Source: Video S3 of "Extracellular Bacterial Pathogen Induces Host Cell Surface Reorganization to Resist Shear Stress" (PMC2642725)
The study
The authors grow meningococci as microcolonies on cultured human cells in a laminar flow chamber, apply controlled liquid flow, and test which host cell and bacterial factors matter for how the colonies behave under mechanical force.

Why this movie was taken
It shows a microcolony of a pilV mutant, which lacks PilV, a minor pilin thought to insert into the type IV pilus fibre. A companion movie shows wild type bacteria. Bacteria express GFP (white on black); host cells are not labelled. Single panel, fluorescence time-lapse. The companion's legend says colonies grew for 3 h on an endothelial monolayer, unbound bacteria were removed at 0.04 dynes/cm², then shear was raised to 10 dynes/cm²; this movie was probably made the same way, but its host cell type (endothelial or epithelial) is not stated. The arrow and "10 dynes/cm²" label mark when flow is raised and its direction (upward). Frame interval, duration and scale are not given for this file; the companion covers about 1 min.

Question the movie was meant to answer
What, if anything, happens to a pilV mutant microcolony when the flow is increased?

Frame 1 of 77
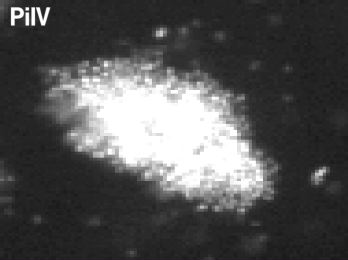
The pilV mutant meningococci have built a dense microcolony that is still intact and attached, before any force label appears. GFP reports the bacteria only, so the host cell beneath is invisible. The colony is elongated, with a tightly packed centre whose signal is saturated, hiding internal packing and depth, and a ragged margin where small spots are probably single cocci or pairs. A few isolated bacteria lie around it, one apparently a diplococcus.

Two kinds of contact hold such a colony: bacteria to one another, and bacteria to the host membrane. In wild type, type IV pili, thin retractile fibres of the major pilin PilE, support both. The pili also deform the host membrane into thin protrusions that reach between the bacteria; cortical actin gathers there afterwards, but it is the membrane remodelling, not the actin, that matters for holding on under flow [PMC13458072]. PilV, a minor pilin, is not needed to build the fibre, and later work suggests it acts mainly by raising pilus number [PMC4195755]. The compact cluster fits this: aggregation and adhesion at low shear do not strictly require PilV.

Raising flow to 10 dynes/cm² will drag on every exposed bacterium. If PilV, perhaps through the host response, strengthens anchoring or cohesion, cells should peel away, most likely from the margin or upper layers; if not, the colony should hold its shape.

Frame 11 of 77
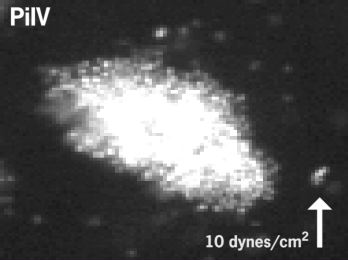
The mutant colony has not visibly responded: its ragged margin, the single bacteria around it and the nearby diplococcus all keep their exact positions as the mark for 10 dynes/cm² appears. This should not yet be read as resistance to force. Even the fine pattern of signal among the marginal bacteria is unchanged, without the small jostling that live, loosely held cocci would be expected to show, so the movie is probably holding a still image to introduce the flow label.

The frame is therefore best taken as the state just before loading. Once flow acts, drag will push bacteria in the direction of the arrow, across the colony's long flank. Bacteria on top and along the edges should feel it most, and those lacking firm contacts with neighbours or with the host membrane should be the first to shift or leave downstream.

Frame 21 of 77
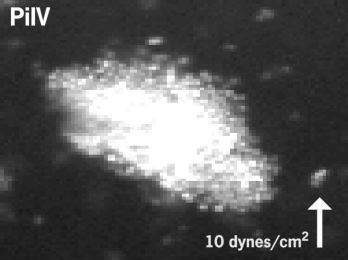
The mutant colony has rearranged slightly but has not visibly come off the host surface, and the stronger flow may not yet be acting on it. Along the downstream margin bacteria have regrouped, with small clumps now projecting a little beyond the old edge, while the end of the colony near the lone diplococcus has lost much of its saturated signal and looks mottled. The area covered by bacteria and the colony's centre are essentially unchanged, so this looks more like jostling of live, piliated cocci, or a small change in focus, than loss. The saturated core could still hide losses from the upper layers.

Retractile pili constantly make and break contacts between neighbours, so some reshuffling is expected without strong drag. The neighbouring diplococcus has stayed in place, but if full load has not arrived this says little about its resistance. Most of the other loose bacteria around the colony have changed position or been replaced, so material is moving nearby, but single frames cannot show whether these are cells shed from the colony or suspended cells passing by. The same turnover of loose bacteria occurs in the companion movie with cholesterol-depleted (MβCD-treated) host cells before its colony is visibly deformed.

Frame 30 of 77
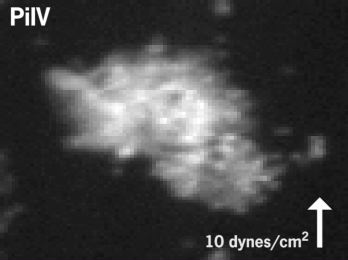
The pilV mutant colony is probably now feeling the full flow and may be starting to lose bacteria, while most of it still holds to the host cell. The first clear sign is the lone diplococcus: by frame 27 it, or another pair that replaced it, sits downstream by slightly more than its own length and is turned, suggesting that its host attachment slips or re-forms under load. It had already begun to turn in place at frame 24, when the colony was still saturated.

Only after that does the saturated core give way, at frame 30, to a dim, patchy mass with darker gaps. A slight concavity in its upstream flank has widened into a notch. Bacteria may have left the upper layers and this face, where drag is strong, as pilus-mediated contacts between neighbours yield. However, the background and isolated bacteria have dimmed and blurred too, so a change of focus or exposure accounts for an unknown share, and the area covered by the colony has hardly shrunk. The wild type and MβCD companions also blur for a time around the start of flow, as if the surface shifts in depth. Loss from the top is therefore plausible here, but detachment of the base is not seen.

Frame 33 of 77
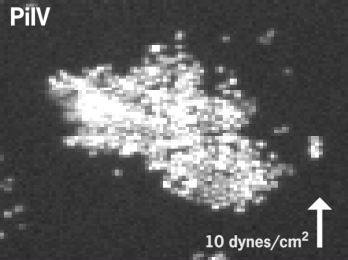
The pilV mutant colony is still anchored to the host cell but is probably thinner and looser than before loading. With the image sharp again, much of the formerly saturated mass resolves into separate cocci with dark gaps between them, and only one end stays densely packed. The covered area is just 5 to 7% smaller than before the core dimmed, whereas the total signal is nearly a fifth lower, and saturation before loading makes that an underestimate if exposure is equal. This suggests that upper bacteria have been stripped away, exposing a layer nearer the host membrane, although the change in focus and brightness limits the comparison.

The upstream notch is still visible but narrower, so part of it was displacement or blur rather than lasting loss. On the downstream side, bacteria form a ragged projection and a few small clumps stand apart from the main mass, as expected if drag pulls neighbours apart faster than pili can hold or re-form contacts. The diplococcus and several nearby single bacteria have kept their places, so some host attachments are withstanding the load over this interval.

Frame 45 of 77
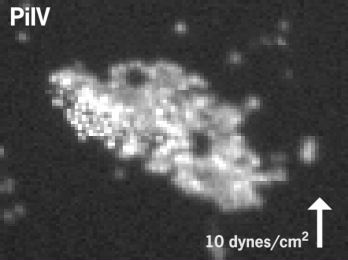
The pilV mutant colony is losing bacteria from its margins and opening up inside, but its main body remains attached to the host cell. Its covered area has shrunk by about a tenth since frame 33. Dark gaps in the middle of its less dense part began as small clefts that shifted and merged, and one is now a clear hole; a second, nearer the downstream edge, appeared abruptly and needs confirmation. Neighbouring cocci have probably separated there faster than their pili re-formed contacts, leaving bare host surface.

The ragged downstream projection has gone, and the arm at the upstream edge of the dense end has shrunk back, so exposed bacteria have left or been pulled into the mass. The signal between the gaps is lower, consistent with a thinner layer, though softening of isolated bacteria too means blur contributes. The diplococcus stays bound but has crept sideways toward the colony by about a third of its length, against no general drift, perhaps reeled in by retracting pili. One bacterium just downstream has stayed put since appearing, and another just upstream has not moved, so some host attachments resist this load. Gradual erosion fits better than detachment of the whole colony. The wild type companion stays compact and free of holes at this stage, which makes the loosening look specific to the mutant, although only one colony of each is shown.

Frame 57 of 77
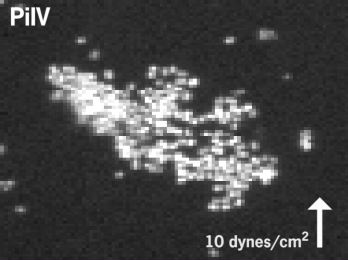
The pilV mutant colony is now breaking up in place: cohesion between bacteria is failing across its less dense part, while many cocci remain attached to the host cell. The hole near the downstream edge was real; it widened, then opened to the margin as its rim of bacteria was lost. The central hole spread into branching clefts, leaving lobes joined by narrow strands, and the upstream flank near the far end has been cut back, leaving a projection. Sharper focus makes the small gaps clearer, but the main openings grew before it sharpened. This is the fastest erosion so far, with the covered area down by roughly another 15%.

Once a gap forms, flow probably reaches newly exposed cocci with fewer neighbours to hold them, so loss spreads from inside as well as from the edges, more than the marginal erosion I favoured earlier. The densely packed end keeps its place, perhaps because more pilus contacts share the load, but it is not spared: its upstream face has been trimmed back along most of its width. The diplococcus has slipped downstream by nearly half its length but stays bound, so host attachment yields without necessarily failing.

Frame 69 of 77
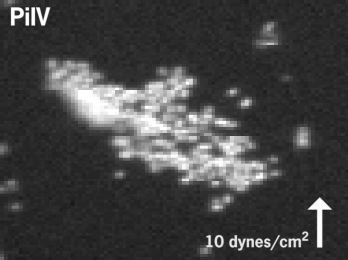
The pilV mutant colony is now shedding bacteria from its loosened half, and its remaining cocci are regrouping, with slower net loss than before. The narrow strand holding the downstream lobe gave way first; the lobe then scattered into single cocci and small groups, leaving two isolated bacteria where it had been. These two have since kept their places, so cohesion failed before host attachment did. The upstream projection shows that breakage is reversible: its tip stood apart as a separate clump at frame 63, was joined to the body again at 66, and by 69 a smaller remnant was cut off once more. Neighbouring cocci probably drifted together and re-formed pilus contacts before drag parted them again. Single bacteria appear briefly downstream, and a small cluster there has grown, perhaps by catching released cocci, though passing bacteria could also supply it.

The central clefts look partly filled, but the image is softer, so this cannot be separated from blur. The dense end stays put; its blurred, saturated upstream flank, beside sharper single bacteria, suggests that it is several layers thick or rests on a raised part of the host surface. The diplococcus also remains bound.

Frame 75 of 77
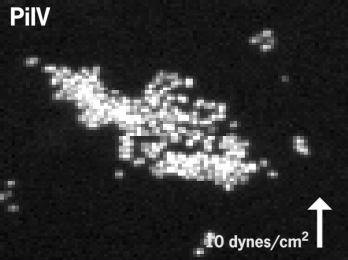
The pilV mutant colony is still losing small groups of bacteria, while a connected carpet of cocci stays on the host cell and packs more densely along its upstream side. The remnant cut off upstream first shrank to one spot and then disappeared. The two cocci left by the scattered lobe moved closer together at frame 72 and are now gone. They were probably swept off, so their host attachment held only for a while, although they may have been pulled by pili into the small ring of cocci now lying at the colony's edge nearby. A bacterium now stands apart beyond the tip of the dense end, probably separated from it.

With focus sharp, the central clefts stand open, while the band of cocci upstream of them is brighter relative to the rest of the colony than in the last sharp view at frame 57. Survivors have probably been pushed downstream by drag or drawn together by pilus retraction, so the carpet is compacting in one strip while it stays perforated beside it. The dense end now resolves into packed cocci with a ragged upstream flank. That weakens the evidence for a thick stack there, but refocusing alone could explain it. The diplococcus has turned yet remains bound, so some attachments pivot without failing.

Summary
Meningococci in a microcolony are held by pilus contacts with one another and by attachment to the host cell. Drag loads both. PilV, a minor pilin, is not needed to build a colony at low shear: the mutant began as a dense, attached mass (frame 1). No frame interval is given, so times are frame numbers; the opening image is held to frame 20, and after that a new image comes every three frames. The label for 10 dynes/cm² appeared by frame 11 over the held image. By frame 21 bacteria had rearranged without visible loss. Full load probably arrived between frames 24 and 30: a neighbouring diplococcus was displaced or replaced downstream by frame 27, and the core dimmed at 30, partly through focus. By frame 33 much of the mass resolved into separate cocci, probably a thinner layer. Clefts became holes by frame 45 and left lobes joined by narrow strands by frame 57. A downstream lobe had scattered by frame 69, while an upstream clump broke off, rejoined and was cut off again. By frame 75 a perforated carpet remained, covering nearly 40% less area than before loading, with one end still densely packed. The colony therefore eroded and loosened from its edges and interior, rather than detaching whole. Cohesion probably failed before host attachment in many places.

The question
The pilV mutant microcolony progressively loosens and loses bacteria when flow is raised, but it is not removed completely before the movie ends. Frames 1 and 33 show the change from compact mass to separated cocci; frames 57 and 75 show the open gaps and the surviving carpet. The wild type companion differs clearly: under the same labelled shear its colony stays compact, opens no holes, and its covered area grows by roughly 10 to 15% while the mutant's shrinks. The MβCD companion, in which host cells are treated to remove cholesterol, also yields, but its colony is drawn out downstream and dims rather than becoming perforated. The contrast supports a need for PilV under force, but each movie shows one colony, the mutant's is larger and more elongated at the start, and complementation and replicates are not shown. Why is only partly answered. Other work reports that a pilV mutant adheres and aggregates yet fails to reshape the host membrane, and that lower pilus number could explain this [PMC4195755]; PilV may also bind host receptors directly [PMC5461506]. Host cells are unlabelled, so a missing membrane response, which would fit, cannot be seen. Saturation and focus changes prevent a reliable count of lost bacteria.

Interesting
1. Some isolated bacteria outlast parts of the colony. One just upstream of it stays in place from frame 33 to 75, while the diplococcus turns, slips, and creeps sideways toward the colony by more than half its length. A small cluster beside the wild type colony also moves toward its colony, so retracting pili may be pulling in both strains, though host movement could contribute. Host attachment may sometimes be stronger than cohesion, or these cells may feel less drag. Moderately sure, assuming the same cells persist. Test: track single cells at several shear levels, with and without PilV.

2. Bacteria along the upstream side form a denser band between frames 57 and 75, while clefts persist nearby. Pilus retraction or flow could be packing the survivors together. Moderately sure of the denser band, which is present when two sharp images are compared; unsure of the cause. Test: block retraction only after the colony has formed and image with confocal stacks, since in a related species colonies that lack the retraction motor PilT are themselves easily removed by flow [PMC10790696].

3. The dense end persists, though trimmed upstream, while the other half opens up. It may have more contacts, or lie on host membrane with more protrusions. Fairly sure of the difference, unsure of the cause. Test: label host membrane during flow, with actin as a secondary marker, and map bacterial loss against them.

